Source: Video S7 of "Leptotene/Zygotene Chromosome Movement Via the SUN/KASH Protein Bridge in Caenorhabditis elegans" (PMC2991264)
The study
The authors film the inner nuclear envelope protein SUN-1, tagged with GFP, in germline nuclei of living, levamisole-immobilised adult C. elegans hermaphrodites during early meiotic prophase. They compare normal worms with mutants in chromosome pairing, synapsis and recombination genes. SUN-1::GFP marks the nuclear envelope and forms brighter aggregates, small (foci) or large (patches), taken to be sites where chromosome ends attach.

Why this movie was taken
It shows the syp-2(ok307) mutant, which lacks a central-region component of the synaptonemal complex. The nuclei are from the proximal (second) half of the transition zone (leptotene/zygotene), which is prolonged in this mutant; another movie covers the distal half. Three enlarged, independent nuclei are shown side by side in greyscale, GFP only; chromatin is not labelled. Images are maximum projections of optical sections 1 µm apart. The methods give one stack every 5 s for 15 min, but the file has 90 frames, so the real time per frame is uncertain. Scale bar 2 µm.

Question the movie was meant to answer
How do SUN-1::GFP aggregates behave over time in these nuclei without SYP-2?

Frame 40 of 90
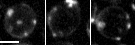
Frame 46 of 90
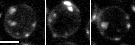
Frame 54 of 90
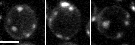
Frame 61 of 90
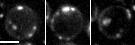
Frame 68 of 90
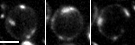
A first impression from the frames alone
The same two large clusters part and return to each other repeatedly. They meet by frame 40, begin to separate by 46, stand about 1 µm apart near 56, touch near 60, blend into a band around 68-72, are 1.2 µm apart at 78 and touch again by 90. Repeated return suggests memory of the partner, such as a chromatin tether, weak pairing-centre affinity or a shared microtubule track. Confinement to one region of the envelope could also cause it without any link.

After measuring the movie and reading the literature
Two chromosome-end clusters meet, then remain neighbours
In one of three filmed worm nuclei lacking a pairing protein, one pair of chromosome-end anchor clusters came together and then lay about 0.7 micrometres apart in the flat image for the rest of the film, with two short wider gaps, which chance closeness in a small area could explain.

Missing first: no depth, no chromosome label, no certain frame time, no matching measurement in a control, and no test of the two-body fit against a single body. Cause is therefore untested.

SUN-1::GFP aggregates mark places where chromosome ends are held at the nuclear envelope. In 1 of 3 nuclei, one pair was followed. A small body crosses to a large one; the gap closes to 0.32 µm and no dip separates them at frames 40-44; then a large and a small body reappear. The large body is partly outside the crop during the merge.

The first reader's later distances are broadly right: about 0.95 µm at 55-57, nearly touching at 60, blended at 68 and 71-72, 1.12 µm at 78, close at 90. But after frame 44 the gap is 0.68±0.13 µm and exceeds 0.85 µm in only four frames, one of them alone. Whether the approaches are renewed fusions cannot be decided, since the fit always assumes two bodies. The small body's fitted intensity also falls from about 5 to 2 while the large one's rises, so identity is not certain. The spread is no larger than in some immobile S3 pairs.

Does this need partner memory? Several results say no: 73% of time-shifted pairings of the same tracks stay as close, short-term motions are uncorrelated, and the relative motion is close to the sum of the separate motions without a plateau. Others point the other way: no time shift gives so narrow a spread, correlation rises at lag 8, and simulated confinement fits only when overlap is forbidden and the area is small. The first two are biased by nuclear-centre error, and the exclusion distance was our choice. The line between the bodies turns about 210 degrees, mainly in two fast steps; nuclear rotation is not firmly excluded because two drift measurements disagree around 49-61.

No repeat was verified in 5 opened movies. S6 offers unverified candidates, while its visible lower-right pair widens. Linking failed in S2 and S10. The left nucleus here gives a wider, unreliable 1.09±0.30 µm.

The source paper already reports coalescence and splitting, counts and times them in this mutant (Fig 2), plots tracks (Fig 4C), and proposes entanglements and repair intermediates under tension (Fig 8). Woglar 2013 reports similar syp-2 motion. Yeast work gives a criterion for linkage that this pair does not meet.

Verdict: ordinary, known behaviour. What is left is the gap of one pair after one split; lasting linkage is possible but unlikely on this evidence (about 0.1).

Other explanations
1. Physical link (chromatin entanglement, repair intermediate, or one patch with two lobes), about 12%. FOR: SD below time-shifted pairings and wide-cap runs; lag-8 correlation; gap MSD 0.012-0.067 µm² while relative-vector MSD reaches 1.15. AGAINST: no short-lag co-motion, relative MSD near the independent sum and without plateau, maximum gap ordinary, narrow SD partly imposed by the fit. 2. Identity, depth or projection artefact, about 6%. FOR: intensities drift from about 2:1 to 8:1, merge is cut by the crop, depth absent, stack spacing 1 µm. AGAINST: three-frame separation at 55-57. 3. Pairing-centre affinity or homolog recognition, about 4%: no chromosome label; untestable here. 4. Shared microtubule track, about 3%: no microtubule label; 210-degree turning is not what one fixed line predicts. Whole-nucleus rotation: not well excluded. Image correlation of the lower half gives steps <=0.2 px at 52-57, 75-80 and 86-89, but the circle fit moves by about 4 px between frames 49 and 61, so the two disagree there; no positive control was run for the correlation.

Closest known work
Nearest: PMC2991264 (source, opened): same mutant, marker and coalescence/splitting, and a link/tension model. Left as new: only the gap of one pair after it split. PMC3591285 (Woglar 2013, opened in part): syp-2; sun-1(wt) aggregates fuse, split and move relative to one another over almost the whole gonad and are pushed and pulled on the spot in the last 3-5 cell rows; no partner-return analysis in passages read. PMC8944930 (Newman 2022, opened in part): labelled yeast loci alternate between close and apart; linkage is inferred when the mean-square change in distance plateaus below the single-locus MSD. Our pair does not meet that criterion. PMC3649994 (opened in part): SUN-1 aggregate mobility in spd-3, no return analysis in passages read. PMC11115365 and PMC3158051: search entries only. PMC3255972: not in the open collection, unread.

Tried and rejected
Missing tests, not run because the call allowance was used: a one-body versus two-body fit on real and synthetic single patches; time-shift and simulation tests in projection with localisation error and centring error modelled; the same hand-seeded fit on pairs in S2, S3, S6 and other nuclei. Cannot be run on this file: 3D positions, chromosome identity, microtubules, known frame time. Rejected: first circle fit (unstable); sphere-surface distances (0.98±0.21 µm, dominated by rim jumps); automated linking as evidence of absence (failed in S2, S10); left-nucleus peak picking as a reliable track (jumps 1.51 to 0.61 µm between frames 76 and 79). In the first submission I gave S6 as a repeat, said that the rest of the nucleus was still at 55-57, and left out the no-exclusion simulations, the 73% result and the MSD comparison; these are corrected here.

